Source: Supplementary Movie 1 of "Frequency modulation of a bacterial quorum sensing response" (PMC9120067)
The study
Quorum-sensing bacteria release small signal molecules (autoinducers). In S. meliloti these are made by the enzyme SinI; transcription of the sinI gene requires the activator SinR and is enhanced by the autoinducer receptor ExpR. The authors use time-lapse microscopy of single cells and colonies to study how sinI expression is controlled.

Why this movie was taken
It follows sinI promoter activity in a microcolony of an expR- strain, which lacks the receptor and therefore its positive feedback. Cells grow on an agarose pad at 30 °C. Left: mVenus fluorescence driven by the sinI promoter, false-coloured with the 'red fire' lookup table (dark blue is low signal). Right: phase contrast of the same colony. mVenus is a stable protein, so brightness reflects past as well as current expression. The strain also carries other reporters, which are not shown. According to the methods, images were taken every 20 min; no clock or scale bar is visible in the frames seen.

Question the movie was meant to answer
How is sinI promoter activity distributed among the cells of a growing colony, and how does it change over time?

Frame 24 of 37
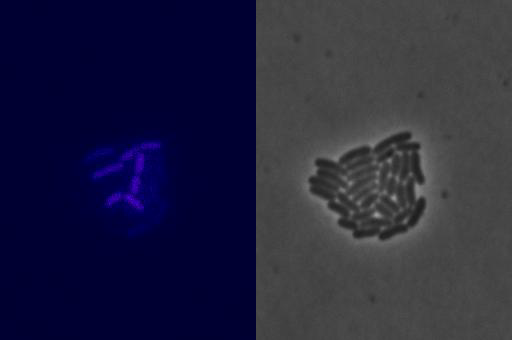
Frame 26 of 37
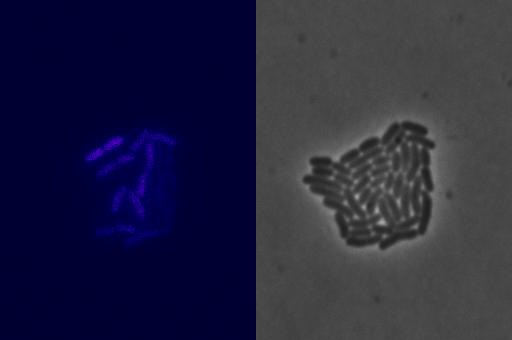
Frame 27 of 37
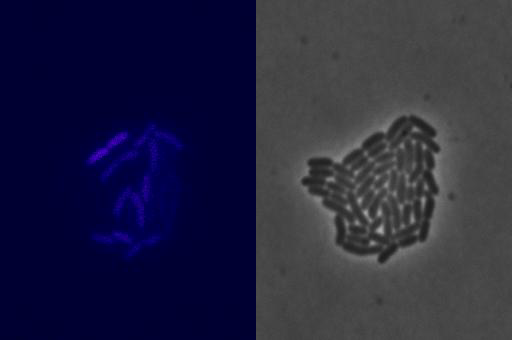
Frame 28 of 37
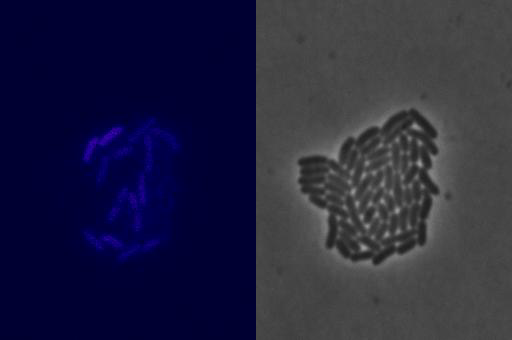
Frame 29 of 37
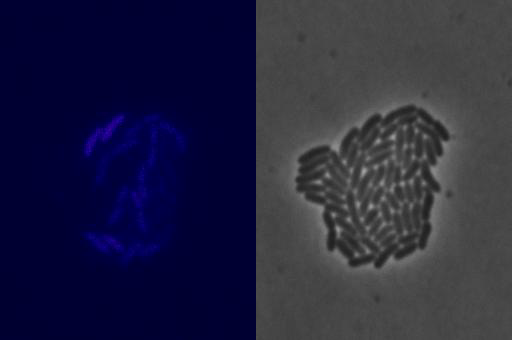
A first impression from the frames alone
SinI firing looks clustered in time and does not scale with cell number. Seen: after the first burst (frames 7-10) there is a long quiet stretch. One strong and two weak activations then appear within about three frames (24-26). No clear new event follows between about frames 28 and 34, although the colony contains far more cells by then. A pair and a possible fan cell then light at frames 35-37. Inference: with a constant chance of firing per cell, the most crowded quiet stretch should have produced the most events. So the idea in the notes that more cells simply give more chances does not fully explain the timing. Firing probability per cell may fall as cells adapt to the fresh pad, or activations may be loosely coordinated by a shared condition that does not need ExpR. With this few events, chance remains a strong alternative, and weak pulses are harder to see in a packed, glowing colony.

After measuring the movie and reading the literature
Gaps between sinI flashes may be chance
In one colony the five to seven flashes of a signal-making gene came in three clumps with a lull of about two hours between the last two, but so few flashes cannot tell a constant chance per cell from a chance that falls with time.

The decisive tests could not be run. Telling a constant chance of firing from a changing one needs many tracked colonies, and telling independent cells from related ones needs their lineages. This movie offers five to seven events in one colony.

Rhizobial cells without the ExpR receptor switch on sinI rarely, in brief pulses whose product is then diluted through the family. The first reader saw the pulses come in clumps, and saw the colony fall quiet when it already had many cells.

The timing is there. A registration-based search finds onsets at frame 7, at 24 to 26, and at 35 to 37. Total signal is flat from 29 to 33 and then climbs. Two small frame-31 candidates I judged to be misregistration; if they are real, there is no lull. Strong artificial pulses were nearly always recovered and weak ones often missed. Compression clips faint glow and makes the frame-26 cells appear too abruptly.

Is the lull more than chance? Several measurements say it might be. At the colony's own rate two to three onsets were expected and none came, P 0.02 to 0.08 for a window chosen afterwards. Counted as seven independent onsets, too many fall early, P 0.01 to 0.04. At the paper's average rate the lull should have held about five to six pulses, P below 0.01, though the whole movie also falls short of that rate. Other measurements are unremarkable: a gap this large anywhere has P 0.06 to 0.21, rising to 0.13 to 0.46 if a third to a half of late weak pulses were missed. Counted as five bursts, the times fit a constant rate.

The source paper covers most of this. Supplementary Fig. 3a plots this colony with pulses near 2, 8 and 12 hours and a low bump inside the lull. Three other receptor-less colonies there pulse at other times. Two promoter copies in one cell barely agree, which speaks against a shared hidden condition. Supplementary Fig. 9d finds no significant change in rate over time in nine colonies, but this colony was probably not among them: Supplementary Fig. 7 places it in another data set.

One loose thread remains. Early on, three of those nine colonies fired often and six not at all, perhaps because relatives share a raised chance. That rests on guessed exposure. Movie 2 is wild type, fires in most frames after 17 and cannot test it.

Verdict: timing confirmed and already plotted by the authors; cause undecided, with chance plus missed weak pulses the likeliest, at about 60 percent.

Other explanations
1. Weak pulses missed in the lull (about 50%, compatible with the best explanation). For: low recovery of weak patches; authors' trace has a low bump near 10 h, about frame 31; their threshold is 6. Against: total signal flat over 29-34.
2. Chance per cell falls as cells adapt to the pad (about 20%). For: front-loading P 0.01-0.04 with 7 onsets; plotted expR- means fall from about 0.18 to 0.03 to 0.02 per h. Against: 6 of 9 colonies have zero in 0-4 h, medians read by eye 0, 0, 0.025, Kruskal-Wallis P 0.70, a weak test; authors report ns; onsets return at 35-37.
3. Loose coordination without ExpR (about 5%). For: clumps in this colony. Against: different times in 3 of 3 other colonies; rs 0.12 between promoter copies, though that test speaks less to a brief condition that only raises odds.
4. Relatives fire together (about 25%, compatible with the best explanation). For: two of four cells at frame 7, neighbours at 26. Against: not traced, very few cases.
5. Codec, focus or bleaching creates the whole lull (about 3%). Against: strong injected signals recovered at 95-100%; older families stay visible.

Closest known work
PMC9120067 (source; opened): same colony, same timing plotted, rate per cell-hour, time-binned test. Left over: only the within-colony clustering test, here inconclusive.
PMC7031267 (opened at selected passages): sigma-B pulses in single cells of B. subtilis microcolonies and biofilms, asynchronous and raised in a spatial gradient; different gene; the passages read give no test of lulls in a colony.
PMC10431680 (abstract opening only): sigma-B circuit can give stochastic pulsing or a single response pulse.
PMC5526673 (abstract opening only): theory of heterogeneous autoinducer production; no pulse timing.
Searches of titles and abstracts found no test of clustering of sinI pulses.

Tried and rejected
Frame-31 candidates: rejected by eye, yet near the authors' small bump; counting them removes the lull. Watershed cell counts are uncorrected and the halo inflates colony area, so three cell-number models were run. Tracing the frame-26 cells to a mother failed because of codec blocks. Movie 2 frames 27-29 are unreliable after a lighting change. Kruskal-Wallis on values read from Supp. Fig. 9d is weak with many zeros. My first verdict, 'not supported', was withdrawn because it left out the front-loading test and the paper-rate test, both of which favour the reader.

